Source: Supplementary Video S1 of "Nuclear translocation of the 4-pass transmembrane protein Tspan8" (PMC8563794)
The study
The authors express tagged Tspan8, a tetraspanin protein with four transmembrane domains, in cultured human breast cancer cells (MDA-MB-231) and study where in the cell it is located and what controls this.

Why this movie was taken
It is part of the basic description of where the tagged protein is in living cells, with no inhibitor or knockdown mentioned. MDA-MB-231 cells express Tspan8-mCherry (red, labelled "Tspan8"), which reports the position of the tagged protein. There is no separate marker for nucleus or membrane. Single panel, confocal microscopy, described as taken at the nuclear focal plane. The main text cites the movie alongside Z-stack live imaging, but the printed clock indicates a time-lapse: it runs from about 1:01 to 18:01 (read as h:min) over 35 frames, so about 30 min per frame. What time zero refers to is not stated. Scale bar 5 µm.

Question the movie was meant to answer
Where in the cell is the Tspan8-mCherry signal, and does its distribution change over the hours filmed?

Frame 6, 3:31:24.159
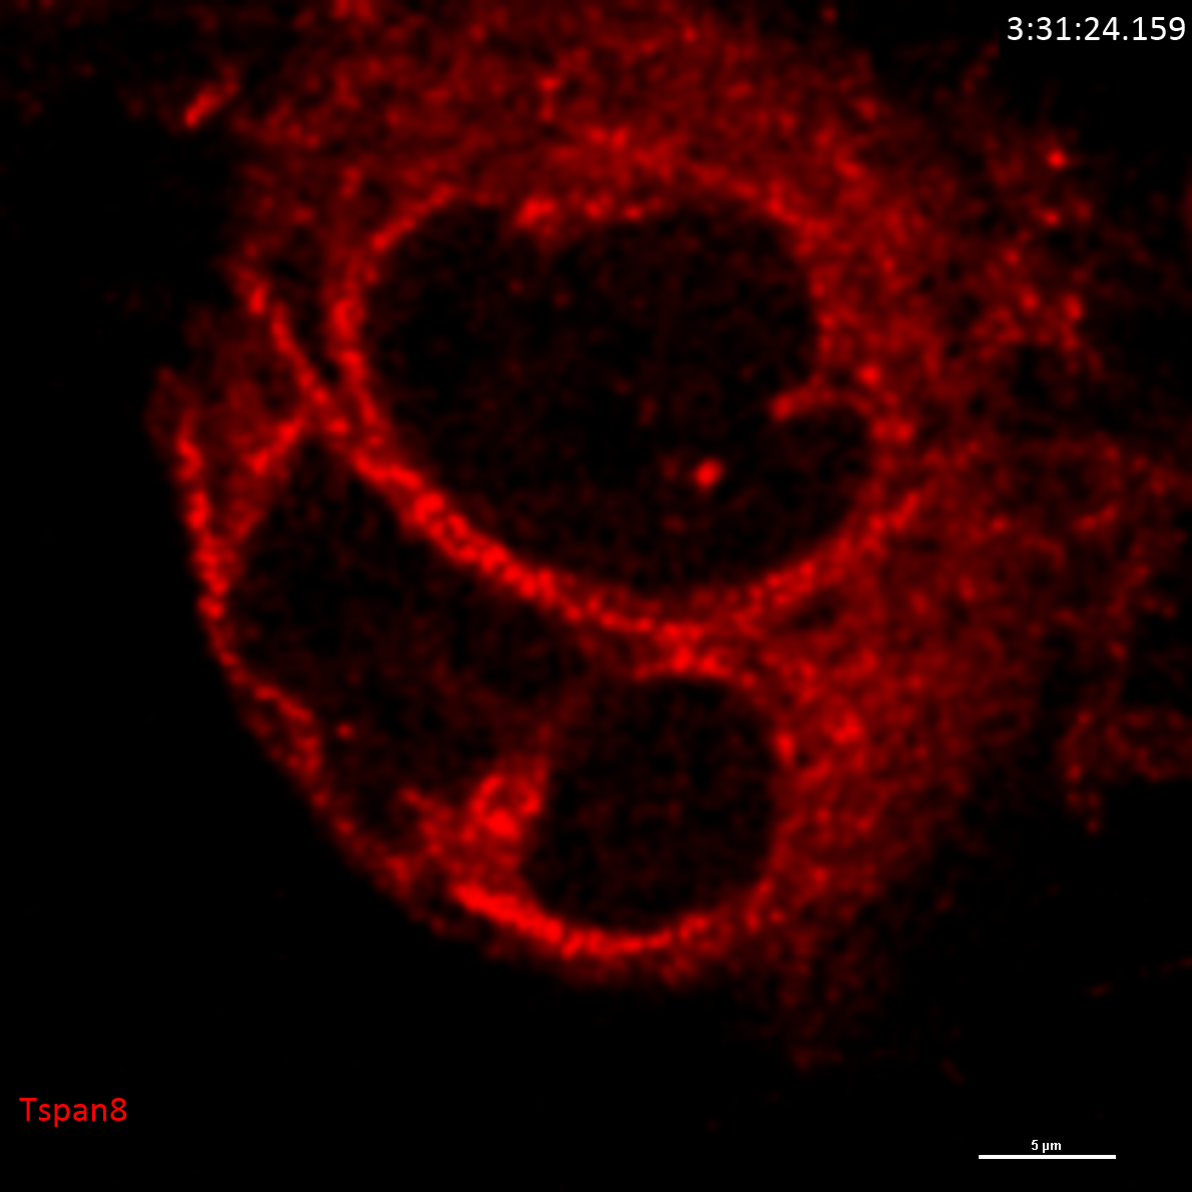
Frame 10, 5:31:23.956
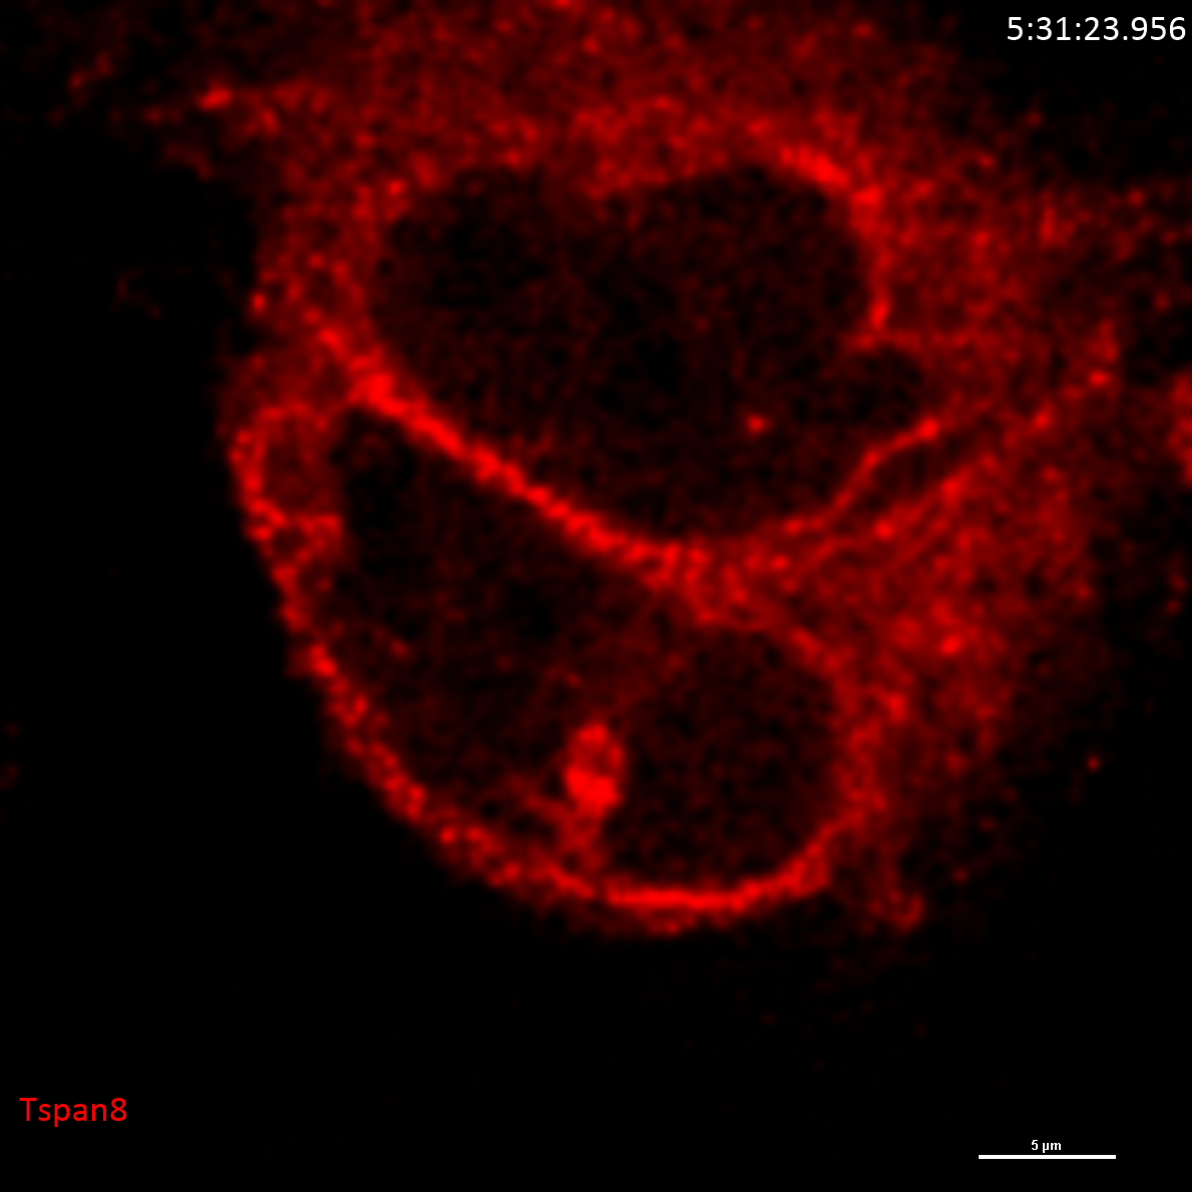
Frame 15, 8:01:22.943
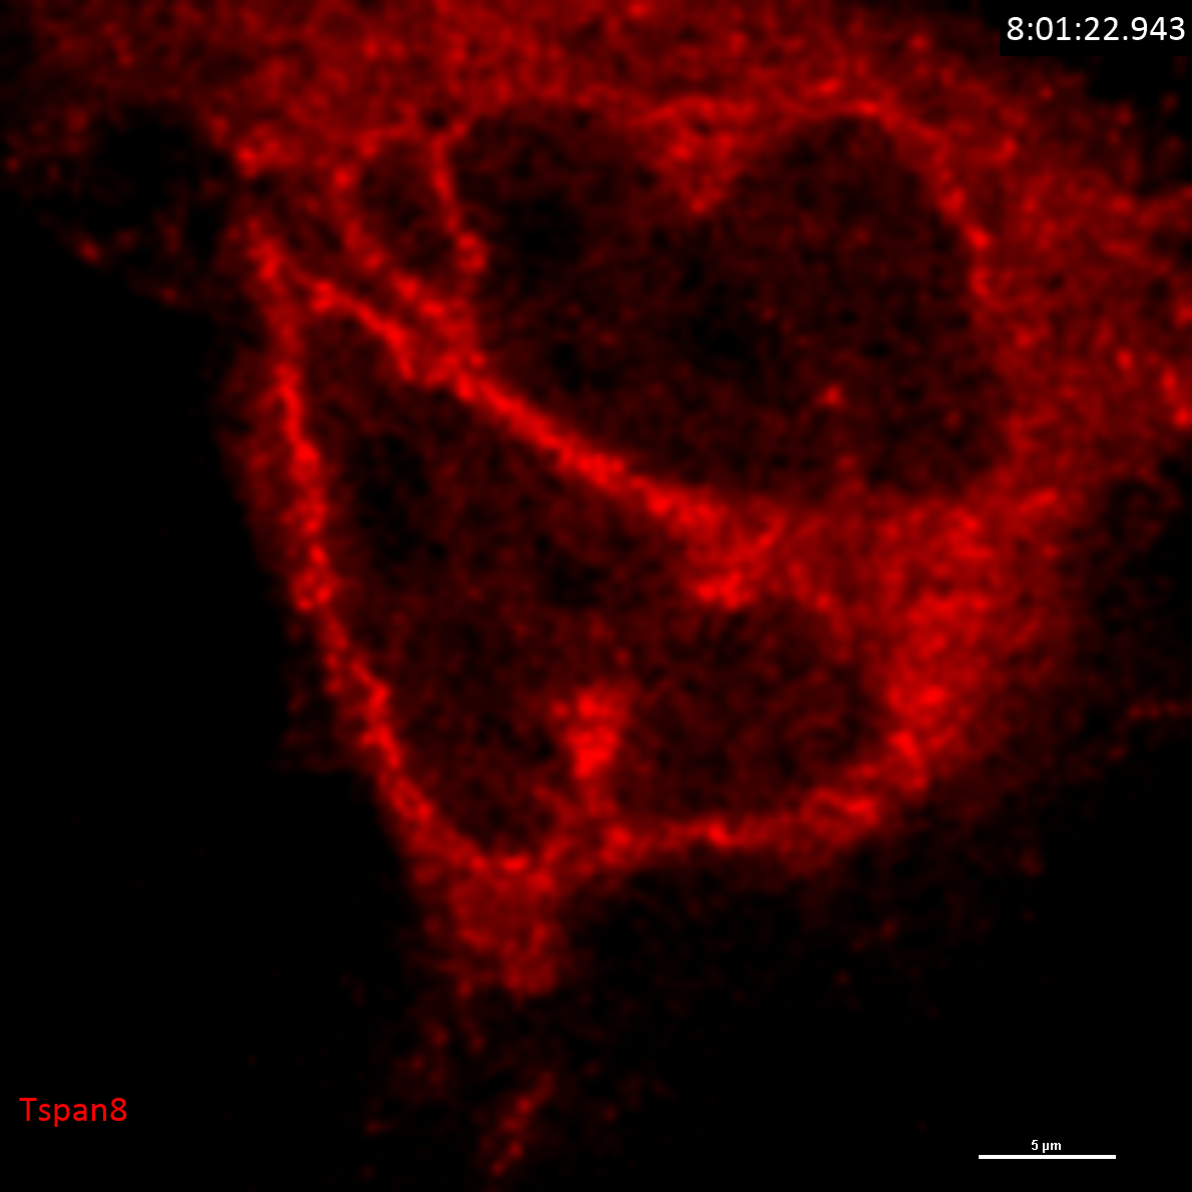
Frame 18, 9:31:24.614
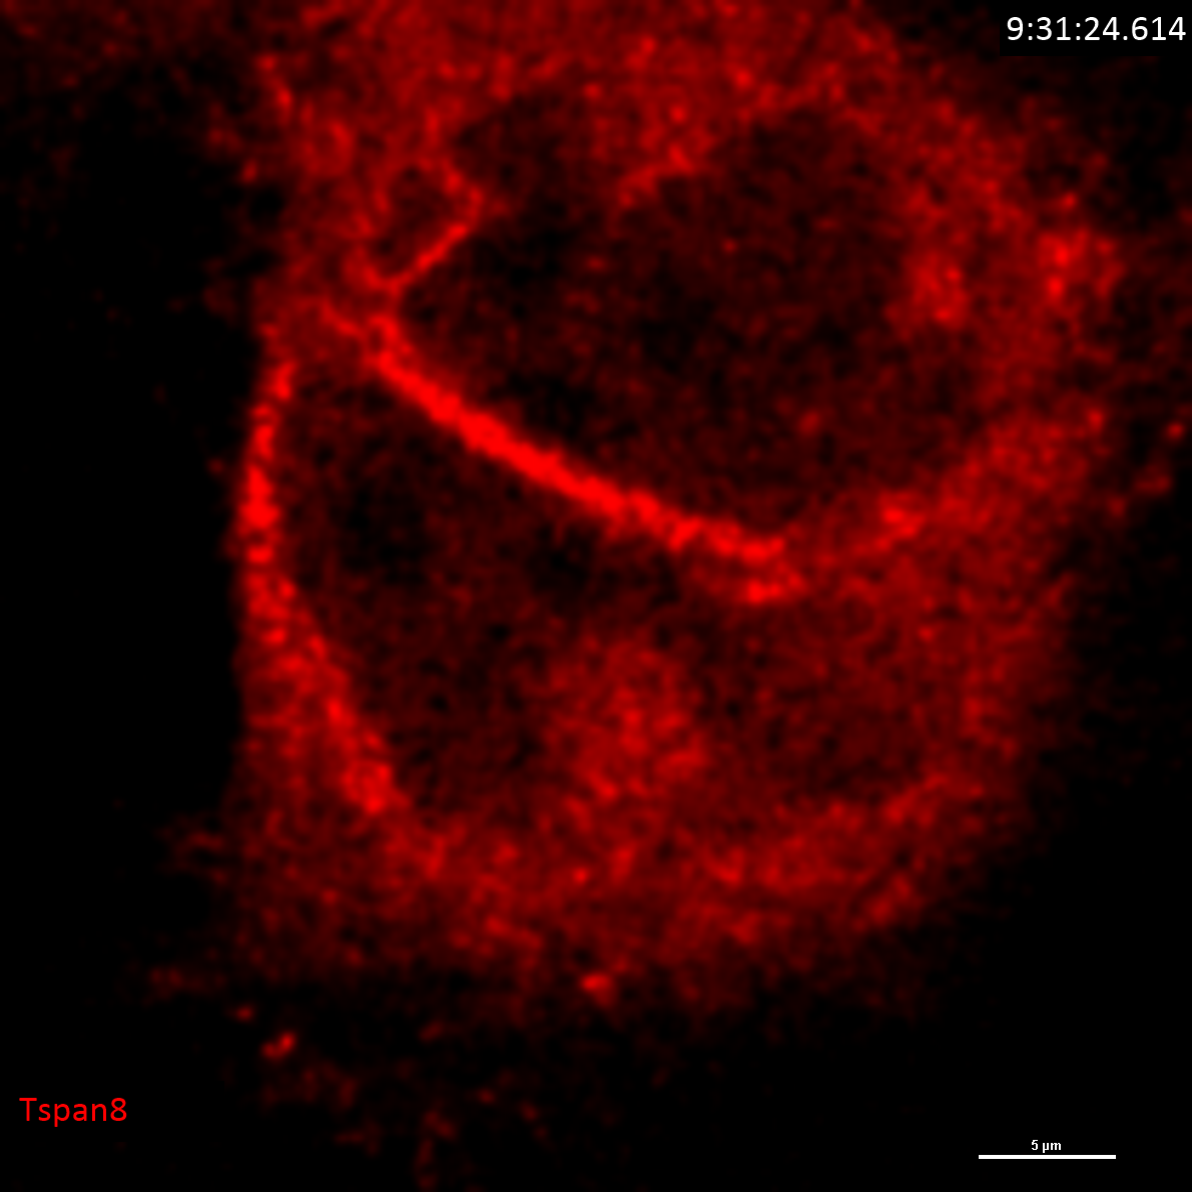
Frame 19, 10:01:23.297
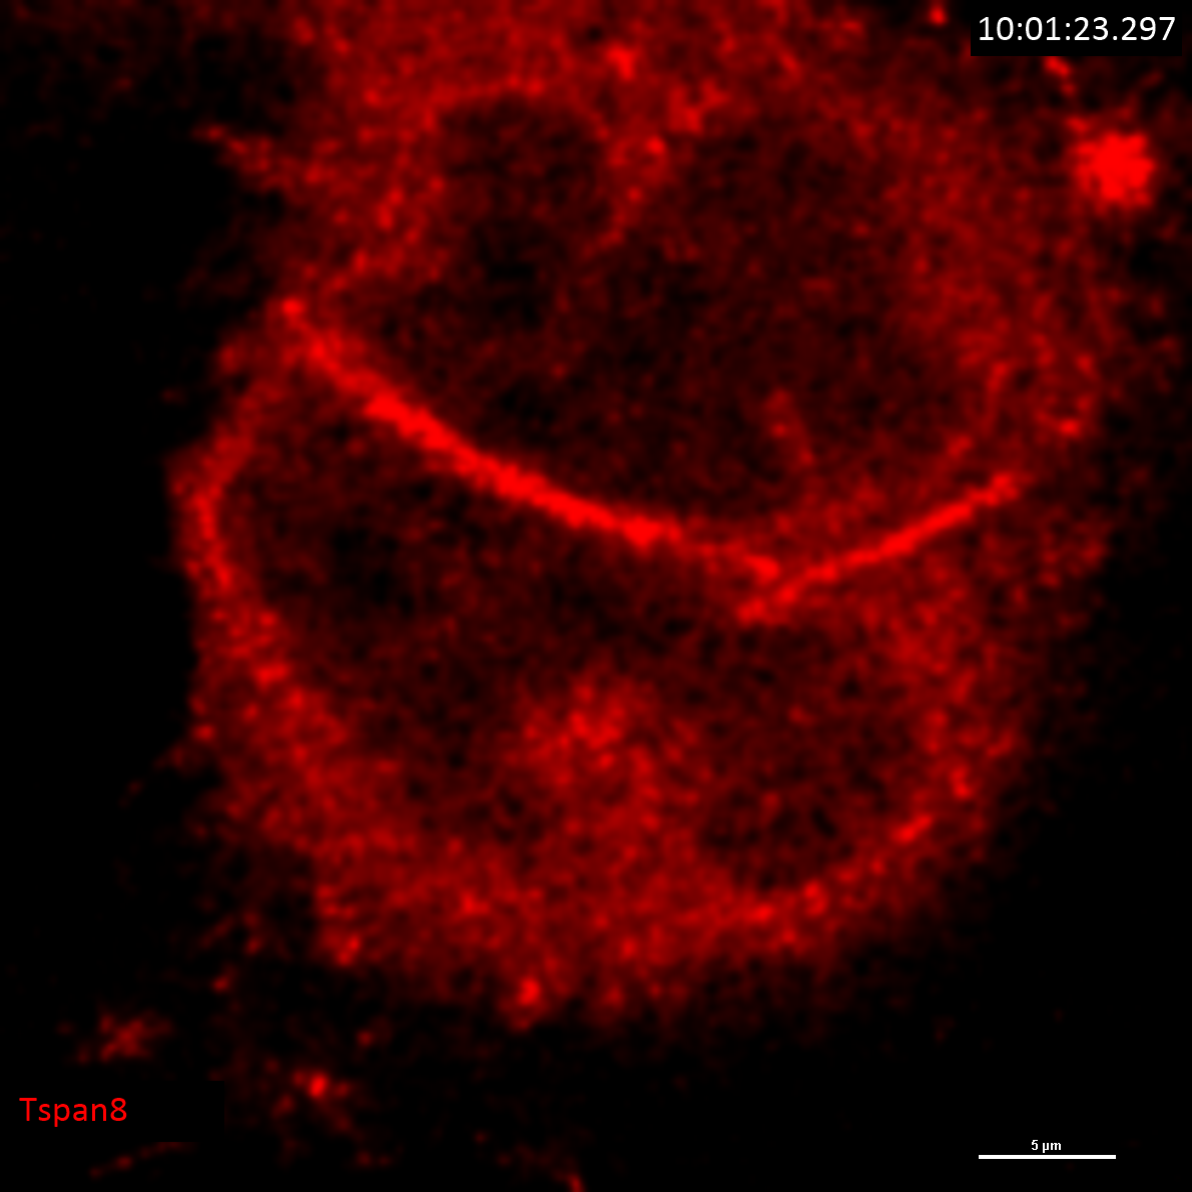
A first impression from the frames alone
A membrane protein's tag slowly fills the nuclear interior, starting while the nuclear rims are still sharp. Frames: both interiors are near black at 1:01 and gain a diffuse signal from about 3:01 on. The notes put the upper nucleus at about 2% of adjacent cytoplasm at the start, a third by 8:01 and half from about 12:01. The rise begins hours before the cells flatten after 8:01, while rims are crisp. Cell-free background stays black and nucleolus-like patches stay darker, so a simple gain increase or uniform haze does not explain it. Knowledge: a four-pass protein should stay in membrane. Inference: full-length Tspan8 may be extracted from membrane, chaperoned and imported over hours. Freed mCherry, rising expression or out-of-focus ER are the main rivals.

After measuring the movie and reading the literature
Membrane protein's red tag slowly fills cell nuclei
In both nuclei filmed (2 of 2, one movie), the red tag on a membrane protein rises over about eleven hours from near nothing to roughly 40% of the surrounding cytoplasm; nuclear entry of this protein is the source paper's own claim, and whether the tag is still attached cannot be seen.

First, what cannot be tested: there is one movie, two nuclei, no DNA or envelope marker, no z-stack and no free-mCherry control. Cause and molecular form are therefore outside its reach.

Tspan8 crosses the membrane four times, so its tag should outline membranes and leave the nuclear interior dark. At 1:01 it does. Both nuclei (2 of 2) then fill: the upper core goes from 4% to 39% of nearby cytoplasm by 12:01, the lower from 6% to 38%. The ratio rises in 19 of 22 steps above and 14 of 22 below, so this is a trend with dips. It starts by frames 2-4, earlier than first reported.

One trap matters. The brightest 0.1% of pixels has nearly the same value in all 35 frames, so each frame was probably stretched separately and only ratios within a frame count. Adding back a large hidden black offset shrinks the upper rise to 0.29-0.48 but does not abolish it.

Is it nucleoplasm, or light from membrane above and below? The upper ratio quadruples while the nuclear edge stays sharp (frames 1-8), and the signal is nearly flat beyond 1 µm from the rim. Dark patches located in one frame were still dark in the next in 15 of 15 pairs in each nucleus, at a median of 0.40 and 0.33 of nucleoplasm at equal depth. Haze would cover nucleoli, so about half or more of the signal in frames 8-23 is nucleoplasmic, assuming they are nucleoli. Against this, the edge later softens and the nucleus spreads, so some haze joins.

The source paper's headline is this nuclear entry, as full-length protein helped by cholesterol, 14-3-3θ and importin-β. The first reader's interpretation is thus the paper's own; only the slow time course is undescribed.

The paper's case against cleaved tag is weaker than stated. In Fig. 1c, Tspan8-mCherry cells carry a band level with free mCherry, and mCherry expressed alone is missing from purified nuclei. Since free mCherry normally enters nuclei, purification probably washes it out. Release of mCherry from a fusion is documented. But importin-β dependence, HA-Tspan8 and endogenous blots speak for the protein itself.

Photoconverted Tspan8 reaches about half its nuclear level within ten minutes, whereas filling here takes hours. I infer that supply sets the pace, not passage. A cleavage-resistant tag, blots over time and raw z-stacks with a DNA stain would decide. The observation is real, but largely the paper's headline, so I score it low.

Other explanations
1. Free mCherry cut from the fusion as a large part of the signal (about 35%). For: Fig. 1c shows in Tspan8-mCherry cells a band level with free mCherry, at least as strong by eye as in the mCherry-only lanes (fractions 1-2), not mentioned in the text; mCherry alone is undetectable in the purified nuclei of its own control (fraction 4), though free mCherry is known to enter nuclei, so purification probably loses soluble mCherry (one blot, not quantified). Release of C-terminal mCherry is documented (PMC3931630); nuclear mCherry via autolysosomes is reported (PMC13399571). Against: HA tag, endogenous blots, importin-β and 14-3-3θ dependence, dark Tspan4-mCherry nuclei. The deciding test, a cleavage-resistant tag, cannot be run here.
2. Out-of-focus membrane as the whole signal (about 7%); a minor late share is likely. For: falling edge slope, growing area, visible folds. Against: held-out dark patches, 30 of 30 pairs in total; flat inner profile.
3. Display scaling or black offset as sole cause (about 5%). For: locked percentile. Against: within-frame ratios rise, corner about 0 in frames 1-16, rise survives offset of 20.
4. Rising expression after transfection as driver of the pace (about 60%; compatible with 1 and with the authors' model): not testable, absolute brightness is lost.
5. Envelope rupture (about 5%): a gradual rise in both nuclei over hours argues against it.

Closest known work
Nearest, opened: PMC8563794 (source). Same: this movie, nuclear Tspan8-mCherry, extraction/chaperone/import model. New here: only the measured single-movie time course (2 nuclei) and the reading of the Fig. 1c control.
PMC10814125 (TSPAN8 review, passages opened): summarises nuclear TSPAN8 via palmitoylation/cholesterol, AKT, 14-3-3θ, importin-β1, with STAT3 and androgen receptor; says how it leaves the membrane is unclear; no time course in the passages read. It cites Lu et al. 2022 Cell Res, which a search did not return, so not opened.
PMC3931630 (passages opened): mCherry released from a C-terminal lysosomal fusion; different protein and compartment.
PMC13399571 (passages opened): mCherry unexpectedly in HeLa nuclei, linked to autolysosomes; no tetraspanin.
PMC6721735 (listing only): full-length EGFR to the nucleus by endosomes; different protein and route.

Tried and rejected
Absolute intensity over time: rejected, 99.9th percentile pinned in every frame. High-pass variance/mean as gain and offset estimate: fits disagree between windows, even in sign, so unused. Hand-picked nucleoli: biased, replaced by the held-out patch test. Top-strip cytoplasm in frames 34-35: the strip fell off the cell. Lower-nucleus ratio after about 13 h: rim lost, not trusted. Segmented ratios stop at frame 23; later frames rest on ROIs only. Searches for other nuclear tetraspanins and TSPAN8 with androgen receptor returned no primary match.

